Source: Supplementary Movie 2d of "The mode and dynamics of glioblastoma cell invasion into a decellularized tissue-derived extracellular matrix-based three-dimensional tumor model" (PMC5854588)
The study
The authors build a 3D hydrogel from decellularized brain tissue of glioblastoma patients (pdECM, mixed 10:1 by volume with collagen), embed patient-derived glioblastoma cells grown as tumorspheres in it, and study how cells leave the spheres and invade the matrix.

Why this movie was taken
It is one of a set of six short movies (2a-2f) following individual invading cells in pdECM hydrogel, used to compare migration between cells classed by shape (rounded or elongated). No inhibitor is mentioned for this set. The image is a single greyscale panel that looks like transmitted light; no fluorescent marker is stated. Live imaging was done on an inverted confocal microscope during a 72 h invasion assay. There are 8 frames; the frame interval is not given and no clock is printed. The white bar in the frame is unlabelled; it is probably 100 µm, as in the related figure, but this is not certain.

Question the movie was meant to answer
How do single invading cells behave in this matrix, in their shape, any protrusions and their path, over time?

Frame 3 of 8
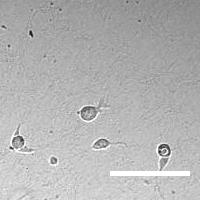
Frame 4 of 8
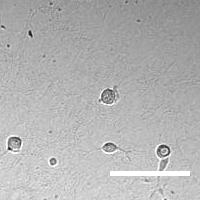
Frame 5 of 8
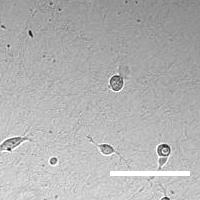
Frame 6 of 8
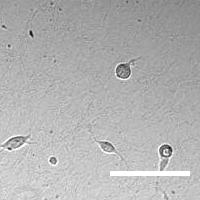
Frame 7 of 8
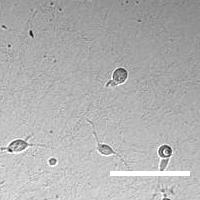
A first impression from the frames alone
Spindle cell's process reaches the site its neighbour vacated. In frame 7 the tip of the spindle cell's roughly 35 µm process lies about 10 µm or less from where the centre of the larger cell sat in frame 3, so near or inside its former footprint (if the bar is 100 µm). Faint lines already lay in this area in frames 3-5, behind the larger cell and beyond the tip of the spindle's new process. The cell that stalled may have been probing a track, loosened matrix or residue left by its rounded neighbour. Reuse of matrix tracks is known from other invading cells. Track use here is an inference from one coincidence, and the lines may be ordinary fibres.

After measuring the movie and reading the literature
One process tip touches a neighbour's vacated spot
In one frame, a spindle-shaped brain tumour cell's thin arm reached the edge of a spot another cell had left, but the arm crossed that cell's path instead of following it and was shorter by the next frame, so ordinary probing is the likeliest explanation.

A glioblastoma cell that has stopped moving often keeps putting out thin processes. The question was whether one such process, on the small spindle cell, had sought out ground left by its larger rounded neighbour. The tests that would settle this, depth, matrix change and residue, cannot be run on one unlabelled transmitted-light plane.

The geometry in the first reader's note is right. Drift is little more than a pixel. Between frames 5 and 7 the spindle's upper tip advances to 6.5 px (about 8 um if the bar is 100 um) from the larger cell's frame-3 centre, within that cell's 7.6 px radius. By frame 8 it is 12 px further away. This is 1 tip of 15, in one cell.

Track use does not follow from it. A process using a track should lie along it. This one meets the path at 74 degrees with 14% overlap. Across the 15 tips, one hit occurred against 0.42 expected by rotation, which can neither establish attraction nor exclude it. The cell body did not follow.

The faint lines behind the larger cell are real: the line filter along them exceeds at least 99.7% of random placements. But their strength is already 3.10 in frame 1, before the cell crossed, against 2.75-4.07 in frames 4-8. This meets one of the first reader's own refutation conditions, with the caveat that cell protrusions lie nearby in frame 1. The process runs beside them, not on them.

Some measurements lean the other way. The tip neared the site over three frames; overlap this large occurs in only 6.7% of rotations; texture behind the cell correlated less between frames 1 and 5 than in any control patch (0.32 against 0.43-0.74). A small local change is possible.

Movie 2a has a better candidate: in frames 14-15 a line lies along a leader's vacated path (94% overlap, 13 degrees), but it may be the leader's tail. Repeats were not counted systematically.

The source paper already says overlapping trajectories 'presumably' indicate invasion-tracks made by leading cells (Fig. 4D). Fig. 5B appears to show this movie, marking only the rounded cell. Labelled trails that guide followers are documented for breast cancer cells and for cancer cells on fibroblast tracks.

My conclusion: a real, brief overlap, best explained as ordinary probing (about 80%). Track reuse is a known idea that this movie does not add to. Z-stacks with collagen reflection and hyaluronan or membrane labelling, over many leader-follower pairs, would test it.

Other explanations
(1) Probing a track, loosened matrix or residue left by the neighbour, about 7%. FOR: tip entered the site; 0.32 texture correlation behind the cell; curve slightly stronger in f4; the paper presumes leader-made tracks. AGAINST: steep crossing, 14% overlap, retraction, 1 of 15 tips; curve already there in f1.
(2) Both cells respond to pre-existing fibres, about 11%. FOR: the curve is a real line and precedes passage. AGAINST: the spindle's process runs to the right of the curve, not on it.
(3) Different depths, overlap only projected: can hold together with the best explanation, so no separate share. FOR: no z data. AGAINST: edges of both cells are sharp in f3 and f7 (95th percentile gradients 63 and 52, then 64 and 48), but focus is too coarse to prove equal depth.
(4) Drift, splice or compression artefact, under 2%. AGAINST: drift at most 1.25 px; the f7 process has line strength 7.4 against a null of about 2.1 for a similar-length line.

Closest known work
Nearest opened: PMC5854588 (source), leader-made invasion-tracks presumed from overlapping trajectories, same cells and gel. Left over here: one process tip, one frame, in one neighbour's footprint, which does not add evidence for tracks.
PMC9091308 (passages opened): MCF10CA breast cancer cells leave hyaluronan- and vesicle-coated trails that followers use; trail formation also in 3D. Real following, labelled; different cells.
PMC10431708 (passages opened): fibroblasts leave membranous tracks, also in 3D collagen, that cancer cells follow; different depositor.
PMC8257581 (passages opened): long-lived footprints guide later cells; 1D and 2D micropatterns.
PMC7190671 (only the abstract opening seen): exosome secretion and pathfinding behaviour.
PMC9110550 (only the abstract opening seen): invasion through collagen channels.

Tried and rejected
Box ridge test was too blunt: it suggested the faint lines were near background. The curve-shaped test shows they are real, but already present in f1. Texture correlation before and after passage gave no lasting change at the vacated sites, with one low value (0.32) behind the cell; it does detect the cells themselves. Length-matched rotation of all spindle tips: too few events to decide; it ignores fibre alignment and depth. Movie 2a as a clean repeat: frame 13 shows no line and frame 14 a thin one between the cells, so the line's owner is unclear. Tips and curves were read by hand. Depth, collagen and residue tests cannot be run on this file.

